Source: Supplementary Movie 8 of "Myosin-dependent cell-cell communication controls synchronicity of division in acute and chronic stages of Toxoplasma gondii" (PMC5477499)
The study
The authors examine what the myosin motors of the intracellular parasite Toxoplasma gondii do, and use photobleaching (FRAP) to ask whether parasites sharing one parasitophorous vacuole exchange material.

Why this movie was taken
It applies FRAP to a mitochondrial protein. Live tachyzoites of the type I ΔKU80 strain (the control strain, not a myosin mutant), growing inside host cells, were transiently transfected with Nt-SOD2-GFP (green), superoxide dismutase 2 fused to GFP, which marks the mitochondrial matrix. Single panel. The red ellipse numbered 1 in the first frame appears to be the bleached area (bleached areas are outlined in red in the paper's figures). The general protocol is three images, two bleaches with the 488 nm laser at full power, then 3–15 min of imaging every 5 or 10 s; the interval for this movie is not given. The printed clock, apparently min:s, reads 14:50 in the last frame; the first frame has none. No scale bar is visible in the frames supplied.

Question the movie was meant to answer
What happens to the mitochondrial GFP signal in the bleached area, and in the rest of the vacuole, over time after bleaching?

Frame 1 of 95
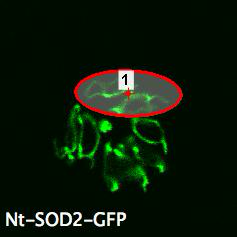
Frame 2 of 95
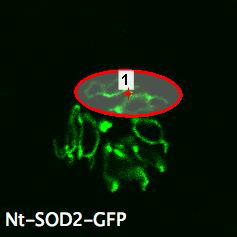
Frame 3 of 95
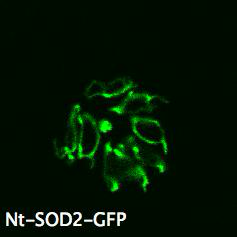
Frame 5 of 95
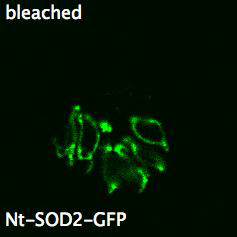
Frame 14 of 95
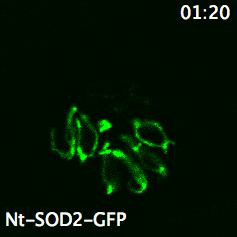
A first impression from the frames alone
A mitochondrial body that is never a lasso keeps switching between compact and lobed forms. Seen: for the whole movie this body stays brighter and more compact than any other profile, and never opens into a ring. Its outline changes between sampled frames: compact (frames 3, 35, 61, 89), clover-like (17, 19), with a small bead or spur (30, 57, 65), and with a curled lower projection (76). Known: the paper's electron micrographs of this strain, as cited in my summary, show coiled mitochondrial profiles in the residual body. Inference: if this is residual-body mitochondrion, it still holds matrix protein and is actively moved or coiled, which is not expected of inert leftover material. A lasso seen end-on or a parasite with a collapsed mitochondrion remains possible.

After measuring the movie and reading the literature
A restless mitochondrial knot between the parasites
In one cluster of parasites, a small knot of glowing mitochondrial tubule stays in one place for 15 minutes but keeps folding and unfolding between images; it may lie in the residual body that links the parasites, but the movie cannot prove that.

First, what is missing: the movie has one optical section and no membrane marker, so where this body lies is untested, and so is what moves it. It is one body in one vacuole.

Inside a vacuole, Toxoplasma parasites stay joined at their rear ends by a residual body left over from mother cells. The source paper saw mitochondrial tubules entering it by electron microscopy, then bleached mitochondrial GFP and saw no return. The first reader noticed a compact bright body in that movie that is never a lasso and keeps changing form.

The observation holds. The body can be followed in 95 of 95 frames and stays within about 1.5 px of one place once vacuole drift is removed. A ring test finds a hole in it in 0 of 95 frames, against 77 of 95 for the left lasso and 40 of 95 for the right ring. It is compact in 29 of 90 frames after bleaching and clearly lobed in 10 of 90, with hooks, clovers and beads whose arms are about 4 px wide, as a bent tubule would look. Consecutive images before bleaching correlate at 0.94; 72 of 89 later 10-s steps fall below that, and shifts do not repair it, rotation only partly.

Several measurements limit the story. Peak brightness is clipped, so 'brightest' mostly means most compact. Other mitochondrial knots change as fast. Opened forms carry somewhat more signal, as if some tubule moves through focus. The body lies 14.7 px from the outline's centre. At a low threshold it touches other signal in 61 of 95 frames, always on the side of the left lasso, though in none at a higher threshold.

My best reading, about 50%, is a tubule in or at the mouth of the residual body: it is in the inner rosette, its relative size fits, and one EM vacuole shows a hooked tubule there, joined to parasite mitochondria. The main rival, about 38%, is part of a parasite's own mitochondrion, for example a branch of the left lasso. 'Actively moved' is not supported.

Mitochondrial material outside parasites is not exceptional: 10.6% of parental vacuoles in fixed cells. The nearest result is the source paper's own static EM. What would be new is only the live folding, and papers I opened already show lively lassos and moving residual-body vesicles. A fast z-stack with a pellicle marker would settle the place; cytochalasin would test actin.

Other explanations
(a) Part of a parasite's own mitochondrion - a branch of the left lasso, a basal end, or an out-of-plane parasite - about 38%. For: low-level contact on the left-lasso side in 61 of 95 frames; 3D rosette in one section; other knots fluctuate as fast; transient extensions <=30 s from the lasso are published. Against: separate at threshold 100 in 95 of 95 frames; a ring in 0 of 95; persists 15 min, not <=30 s. (b) Mitochondrial material left outside parasites and joined to none, or caused by marker overexpression, about 5%: 10.6% of parental vacuoles had extraparasitic material in fixed cells. (c) A parasite with a collapsed mitochondrion, about 5%: only 0.7% of intracellular parasites, always single ones, in the cited study. (d) Apicoplast signal, about 1%: SOD2 is dually targeted, but the body is a folded tubule. (e) Noise, drift or repeated frames, about 1%: against; clipping affects only the brightness claim.

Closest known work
Nearest: PMC5477499 (source, opened): mitochondrial tubule in the residual body by EM, in the same strain; static. What is left as new is only live folding of such a body, if it is one. PMC7018656 (opened): mitochondrial material outside parasites in 10.6% of parental and 30.9% of LMF1-knockout vacuoles; fixed, no dynamics. PMC9845740 (opened): excess mitochondrial material outside parasites / in the residual body when IMC10 or LMF1 is lost; fixed. PMC11486366 (opened): live mitochondria 'very dynamic' at 2-min intervals; MyoA and F-actin affect shape; residual-body mitochondrion in a mutant, fixed. PMC5311943 (opened): 10-s imaging of lassos, extensions <=30 s; not the residual body. PMC6785269 (opened): mitochondria in a residual-body connection by EM; static. PMC6744512 (opened) and PMC5375643 (opened): live actin and vesicle movement in the residual body, no mitochondria in the passages read. PMC9490983 (review, opened): lasso and collapsed forms. PMC1959373 (opened): SOD2 dual targeting.

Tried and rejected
First track started at a wrong position; its body numbers are discarded, only the frame differences kept. First vacuole outline included the printed label; redone in a check. Bleach dip as a sign of continuity with bleached parasites: within scatter, rejected. Shape change as special to this body: rejected, other knots change as fast. 'Isolated in most frames': true only above threshold 80; at 60 it touches left-side signal in 61 of 95 frames, so the claim was withdrawn as an argument for the residual body and its probability lowered from 60% to 50%. Automated EM segmentation failed; only sizes judged by eye are used. Rotation explains part of the change, and its best-of-24 search inflates the value.

